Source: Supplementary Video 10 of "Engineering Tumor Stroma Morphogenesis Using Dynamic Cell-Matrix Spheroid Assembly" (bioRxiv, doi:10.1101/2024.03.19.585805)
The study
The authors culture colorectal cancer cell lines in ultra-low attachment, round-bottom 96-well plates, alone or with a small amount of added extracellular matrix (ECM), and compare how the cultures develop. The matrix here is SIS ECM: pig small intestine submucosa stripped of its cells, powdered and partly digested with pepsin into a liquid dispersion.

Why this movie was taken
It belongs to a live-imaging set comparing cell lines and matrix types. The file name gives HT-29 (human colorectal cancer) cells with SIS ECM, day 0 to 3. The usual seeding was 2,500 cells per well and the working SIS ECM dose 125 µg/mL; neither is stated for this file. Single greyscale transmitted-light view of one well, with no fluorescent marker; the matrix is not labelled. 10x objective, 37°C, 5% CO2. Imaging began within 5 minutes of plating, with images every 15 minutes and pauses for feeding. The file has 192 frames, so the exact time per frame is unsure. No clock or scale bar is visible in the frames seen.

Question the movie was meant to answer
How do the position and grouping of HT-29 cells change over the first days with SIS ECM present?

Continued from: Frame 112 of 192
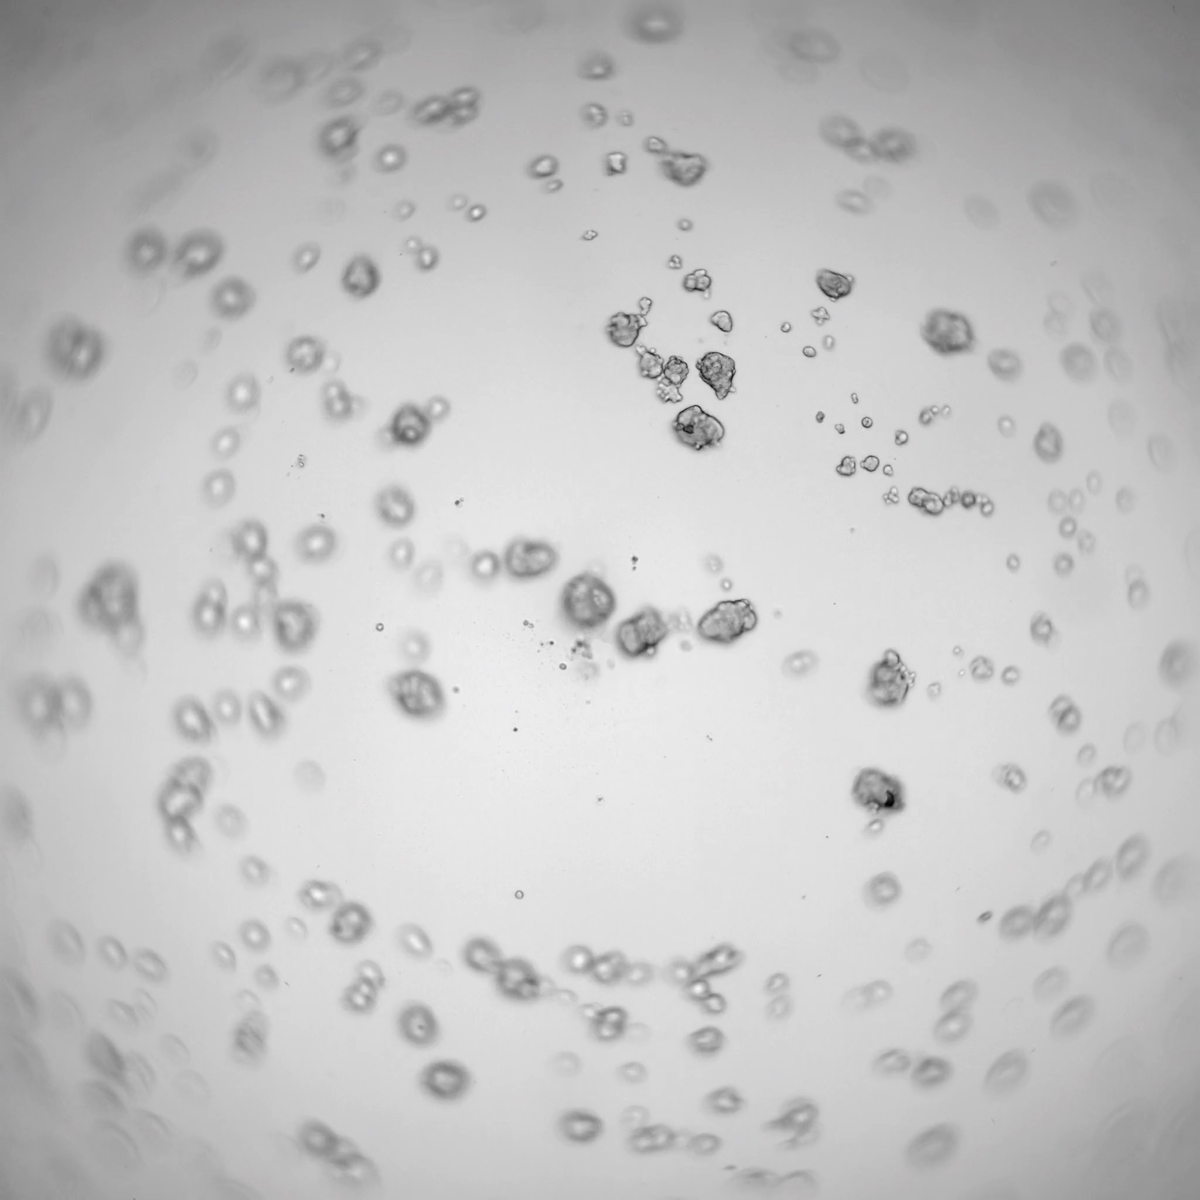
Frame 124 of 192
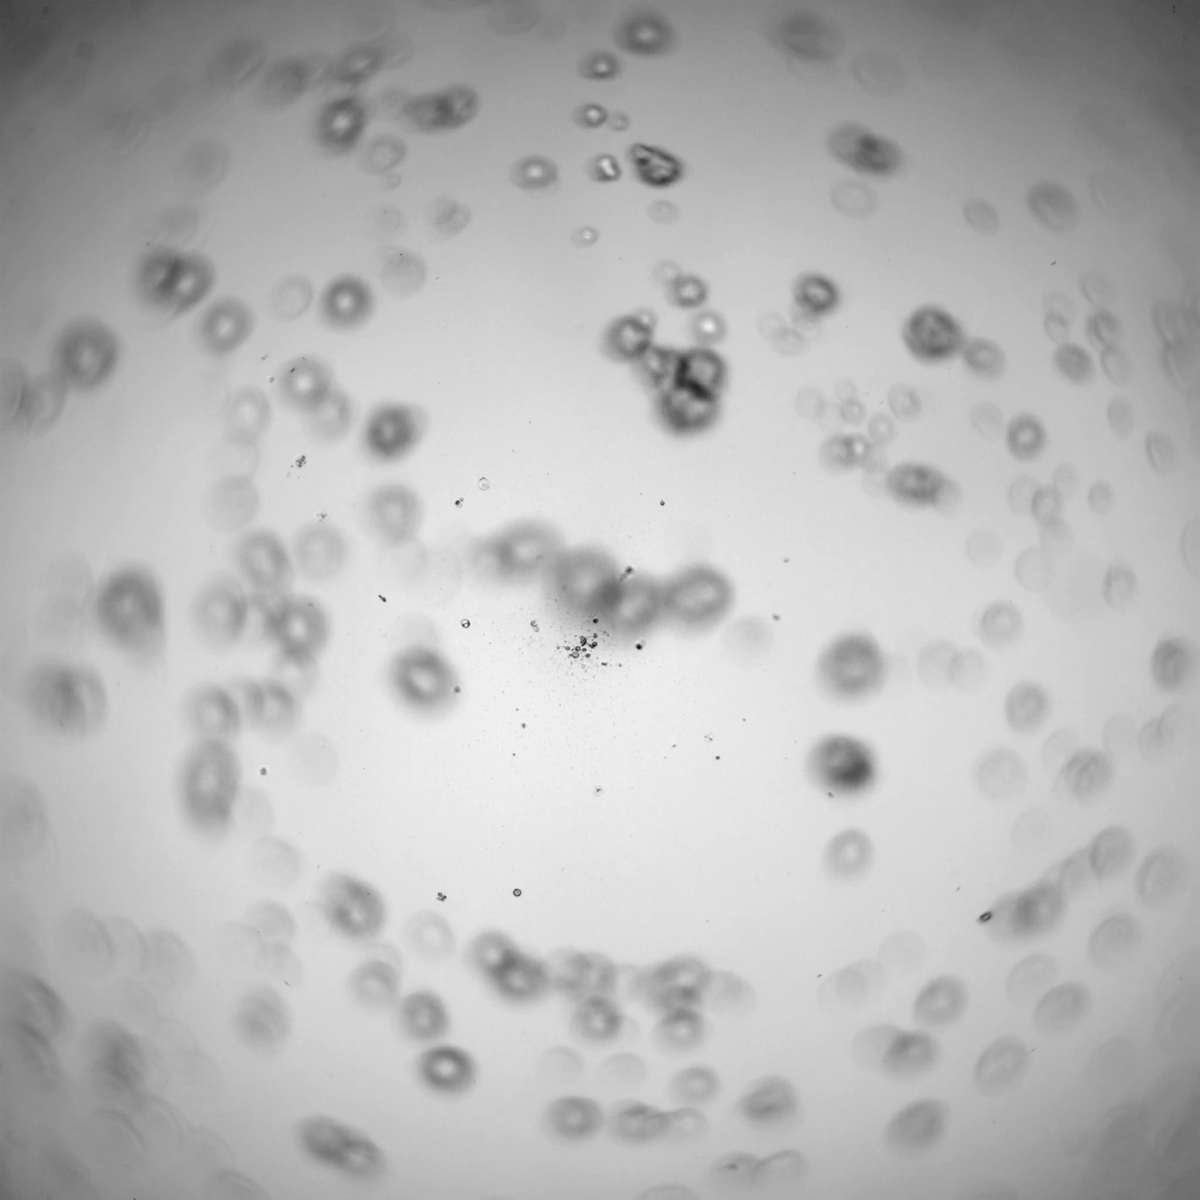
The HT-29 aggregates are now drawing inward over larger distances as well as closing gaps within neighbourhoods. Over roughly three hours, the dense bodies right of centre and their smaller neighbours move together toward the middle, with most of the travel in the second half. Several far-left groups also edge inward, and an upper-left pair closes up. Fixed specks among them rule out stage drift. Such coordinated regional shifts fit integrin-based actomyosin pull through a shared, unseen SIS ECM network, although slow flow remains possible.

In the central row, the formerly travelling pair approaches the large aggregate, while its right-hand neighbour closes steadily on that pair across a few loose small cells. The upper-central group also tightens, and the row to its right shortens. Mid-interval sharp views show lumpy, cohesive bodies, some with surface cells, but no strands.

Later defocus enlarges outlines, so their apparent merging is unproven; measured by centres, the approach is real. There is still no single spheroid.

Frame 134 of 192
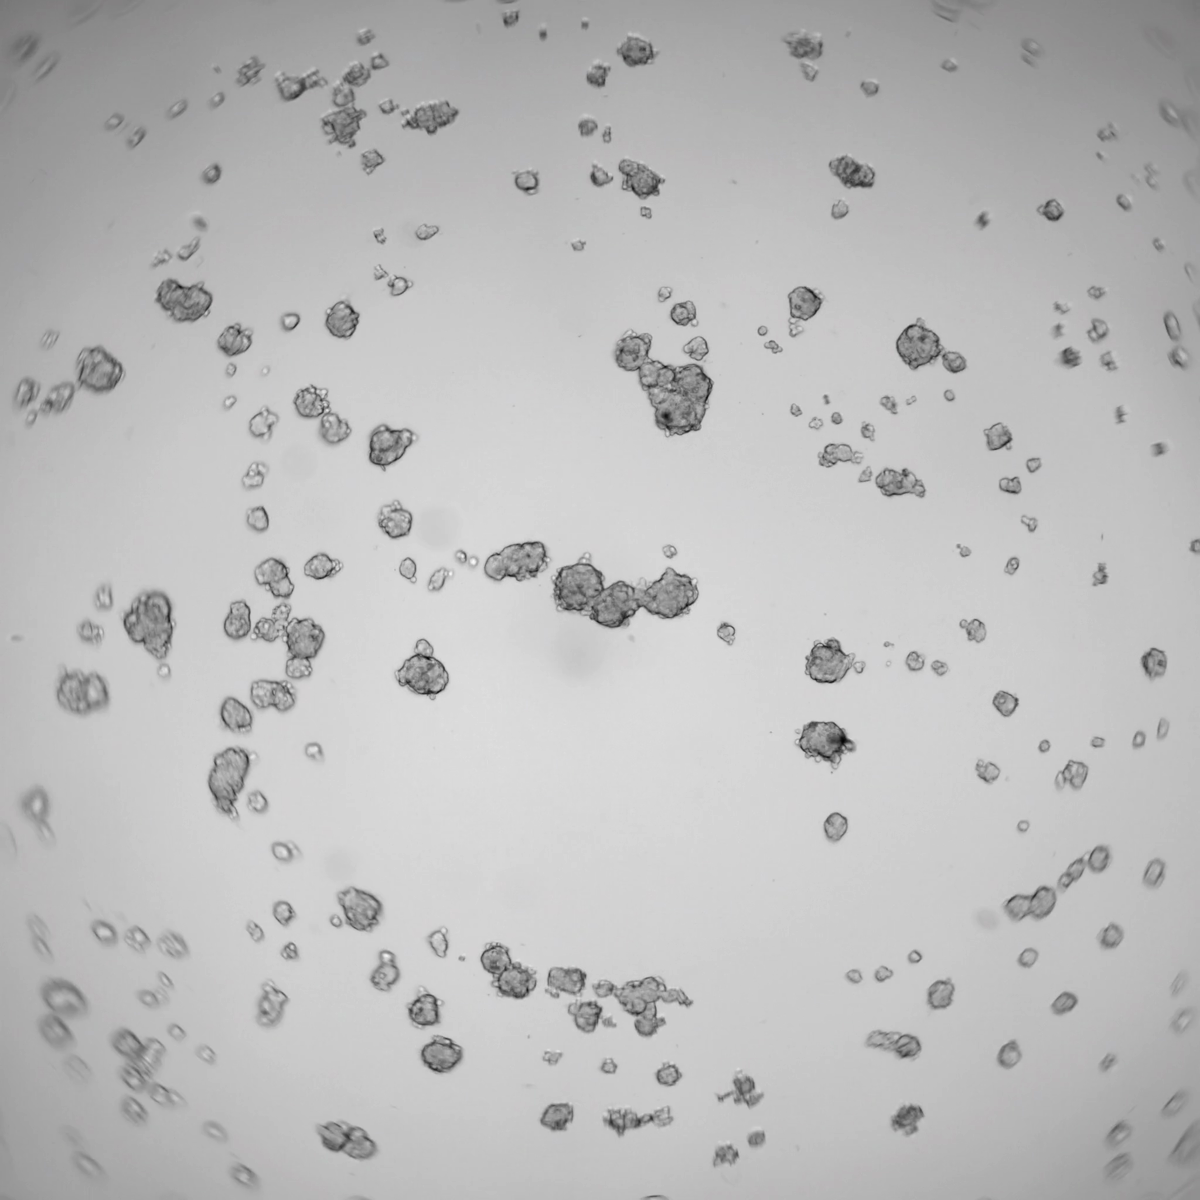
The HT-29 aggregates are being drawn inward as a near-field-wide movement, slowly, over roughly 2.5 hours. Bodies at the top, left and right all edge toward the middle, while the dense pair right of centre moves up and inward, its gap narrowing, with the small body below following. Nearly nine-tenths of the outer bodies move inward at matched focus, so the drift is real. HT-29 cells in collagen I show no such travel, so a collagen gel alone does not produce it. Large and small bodies moving together favours integrin-based actomyosin contraction of a shared SIS ECM network over independent migration.

Debris pooled at the well's low point is sharp only when the aggregates are blurred. If it lies on the well floor, the aggregates are probably held above it by unseen matrix. That fits their slow pace, since free HT-29 cells without matrix reach the bottom within the first hour.

Fusion advances most in the upper-central group, where bodies that had met around a small hole close it and become one mass. In the central row, the large aggregate touches the former travelling pair, which joins its right-hand neighbour through a neck that shortens. The left body remains separate. Knobbly surfaces and clefts show that E-cadherin-type contact still precedes full rounding.

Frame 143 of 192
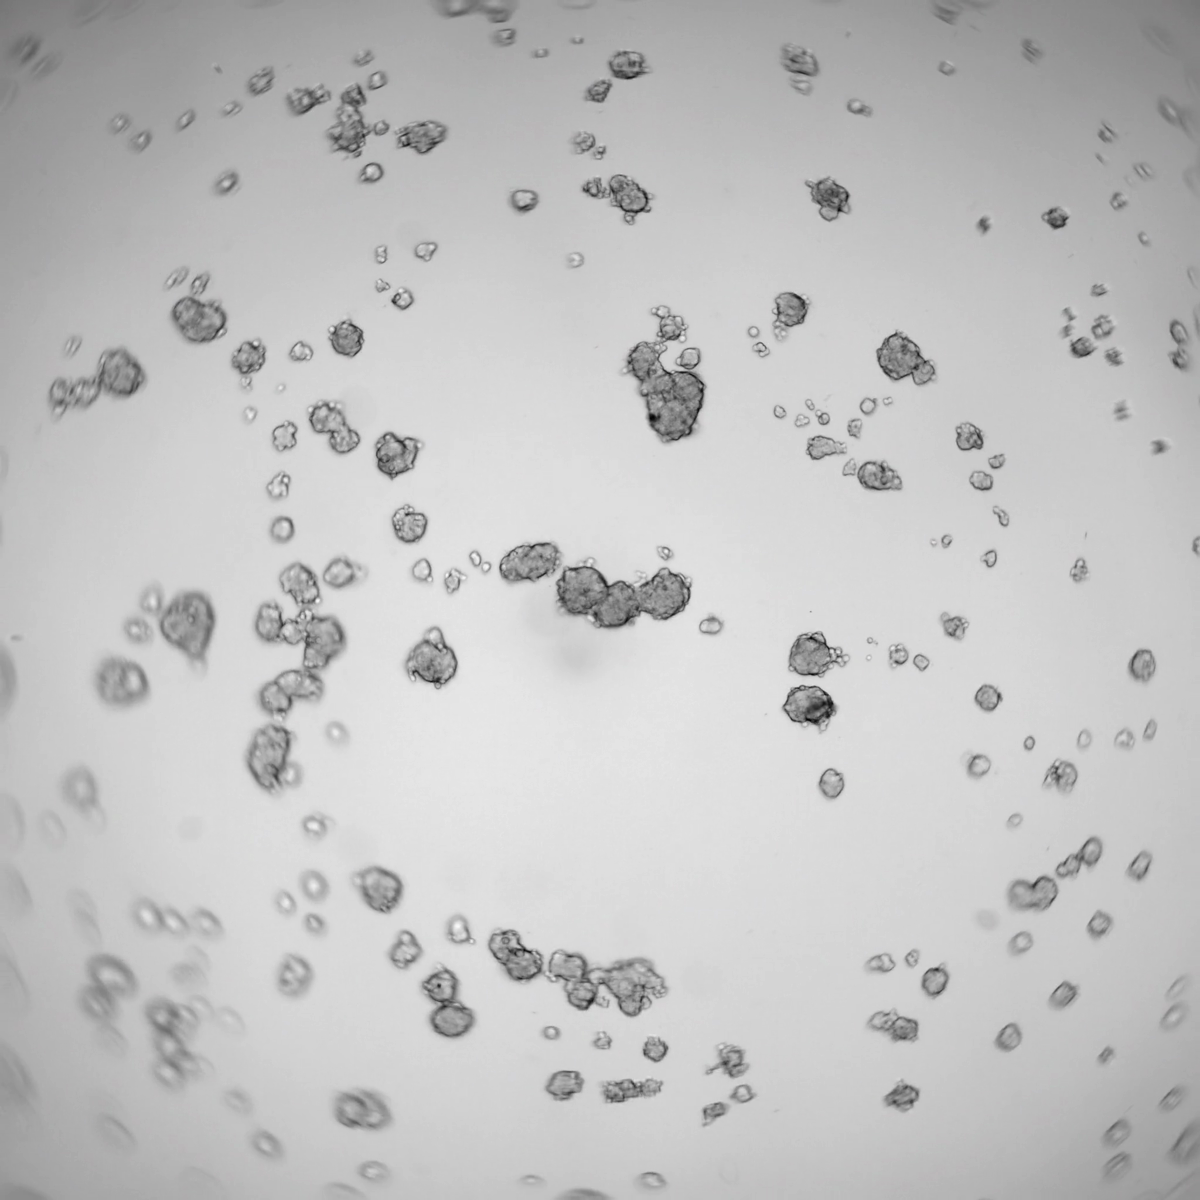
The HT-29 aggregates are moving inward as one contracting field, now including the lower arc, over roughly 2.25 hours. That arc rises toward the central row, so the bare space between them narrows; the earlier parting was not permanent, and any SIS ECM rupture there was at most partial.

Travel is steady, at roughly a cell diameter per hour. Central bodies barely shift, bodies farther out move more, and the left and lower-left ones move farthest. Integrin-based actomyosin shortening of a continuous unseen matrix would produce this. Free sliding down the bowl would be far faster, since without matrix these cells gather in under an hour. Slow sagging of a weakening gel under the aggregates' weight remains possible. Groups at the upper-right rim hardly move inward, so coupling is probably uneven.

The inward movement creates new contacts: bodies in the left column link up, and a lower-left pair meets. The dense right-hand pair closes most of its gap without touching. The upper-central group smooths into a pear-shaped mass, so E-cadherin-based fusion can run further there. Clefts persist in the central row, and its left body remains separate.

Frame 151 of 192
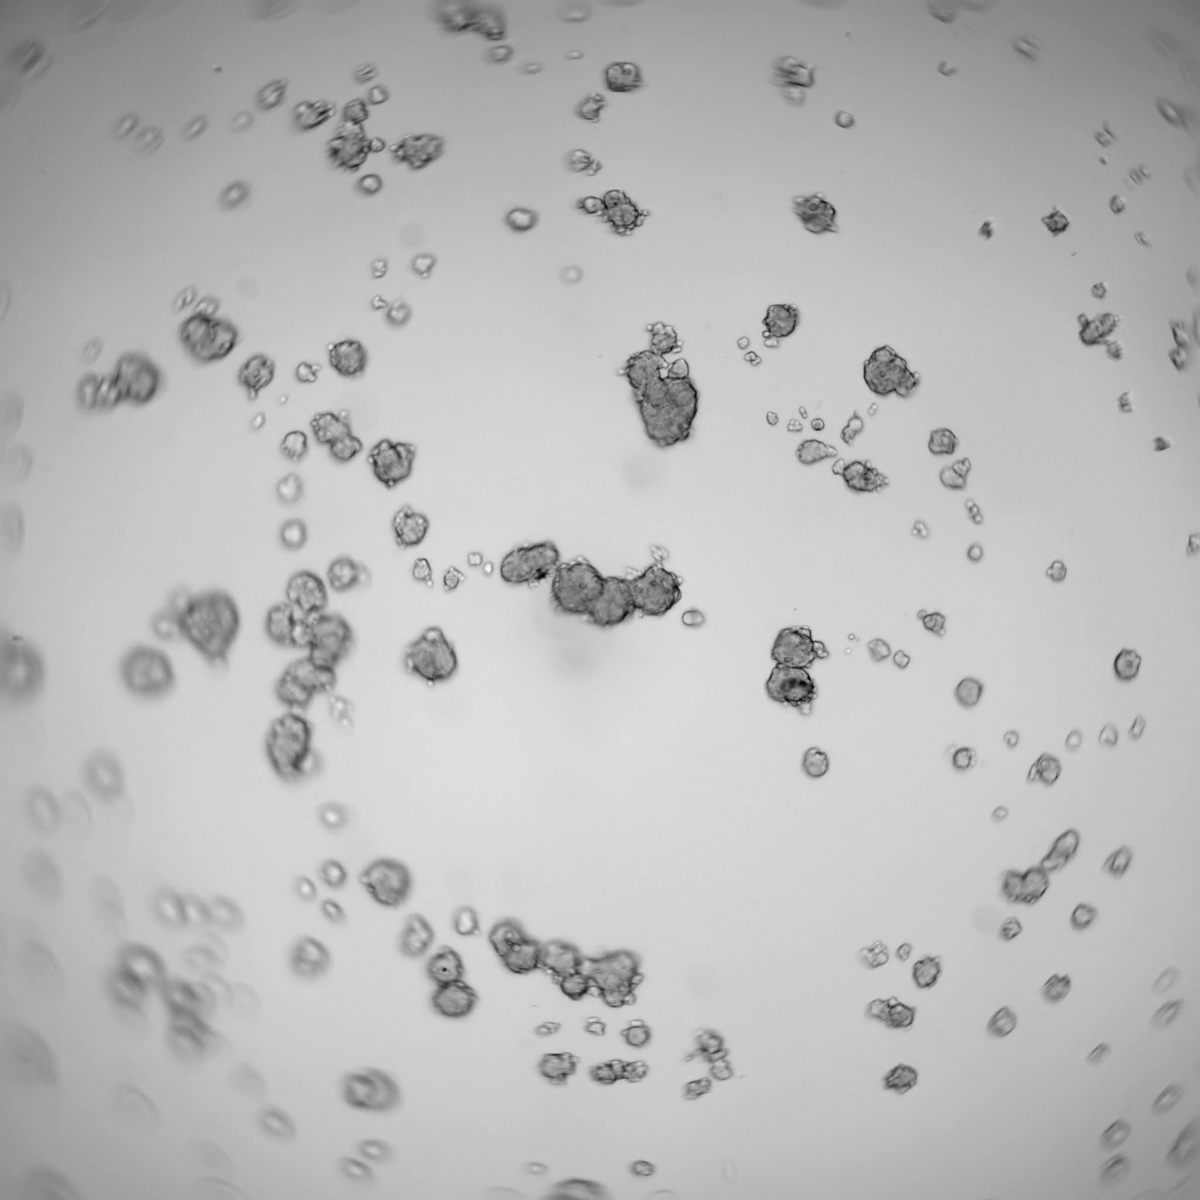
The HT-29 aggregates keep moving inward over roughly two hours, and this now turns near neighbours into contacts. The dense right-hand pair closes its remaining gap by mid-interval and touches, though a cleft remains. The lower arc rises and shortens until its separate bodies form a nearly continuous chain. In the upper-central group the notch between the lobes fills in, probably as E-cadherin adhesion and cortical tension draw surface cells in.

Outer-left bodies still travel farther than central ones, as a shared contraction predicts. Debris that appears to lie on the floor stays fixed meanwhile, making stage drift and strong flow near the floor less likely. This strengthens the case for aggregates suspended in unseen SIS ECM and pulled by integrin-linked actomyosin, although no strands are visible.

At the upper-right rim, several small bodies gather into an irregular cluster without moving inward, suggesting local cohesion there but weak coupling to the wider field. There is still no single spheroid.

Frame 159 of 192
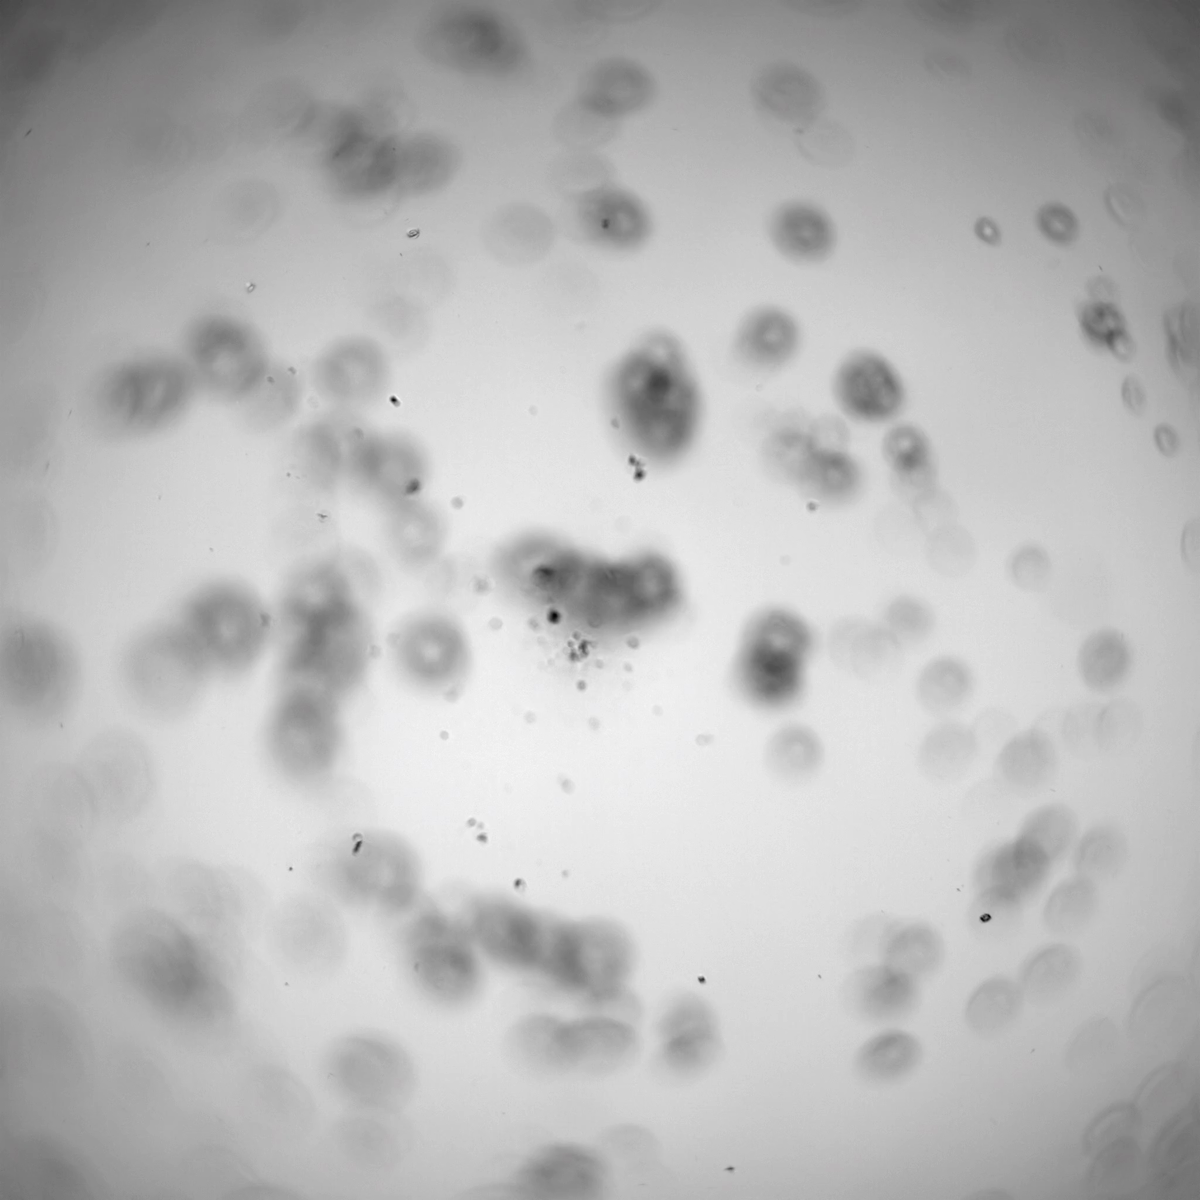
The HT-29 aggregates continue the slow inward gathering over roughly two hours, with no sign of stalling. The dense right-hand pair and the small body below it travel together toward the middle, the lower chain rises, and the outer-left groups move in faster than the left column ahead of them. In the central row, the left body now presses against the large aggregate, ending its separation, although when last sharp the contact was narrow. Bodies at the upper-right rim stay nearly still, so coupling remains uneven.

Steady movement of large and small bodies still fits integrin-linked actomyosin shortening a shared, unseen SIS ECM. The softened outlines now are defocus. The right-hand pair kept its cleft when last sharp, so fusion still lags behind gathering there.

Debris seen in the deep views stays fixed, which rules out stage drift. Its finest central dust is now slightly soft while specks farther out stay crisp, as a bowl-shaped floor would give. That supports its lying on the curved well floor beneath the aggregates, which would then be suspended.

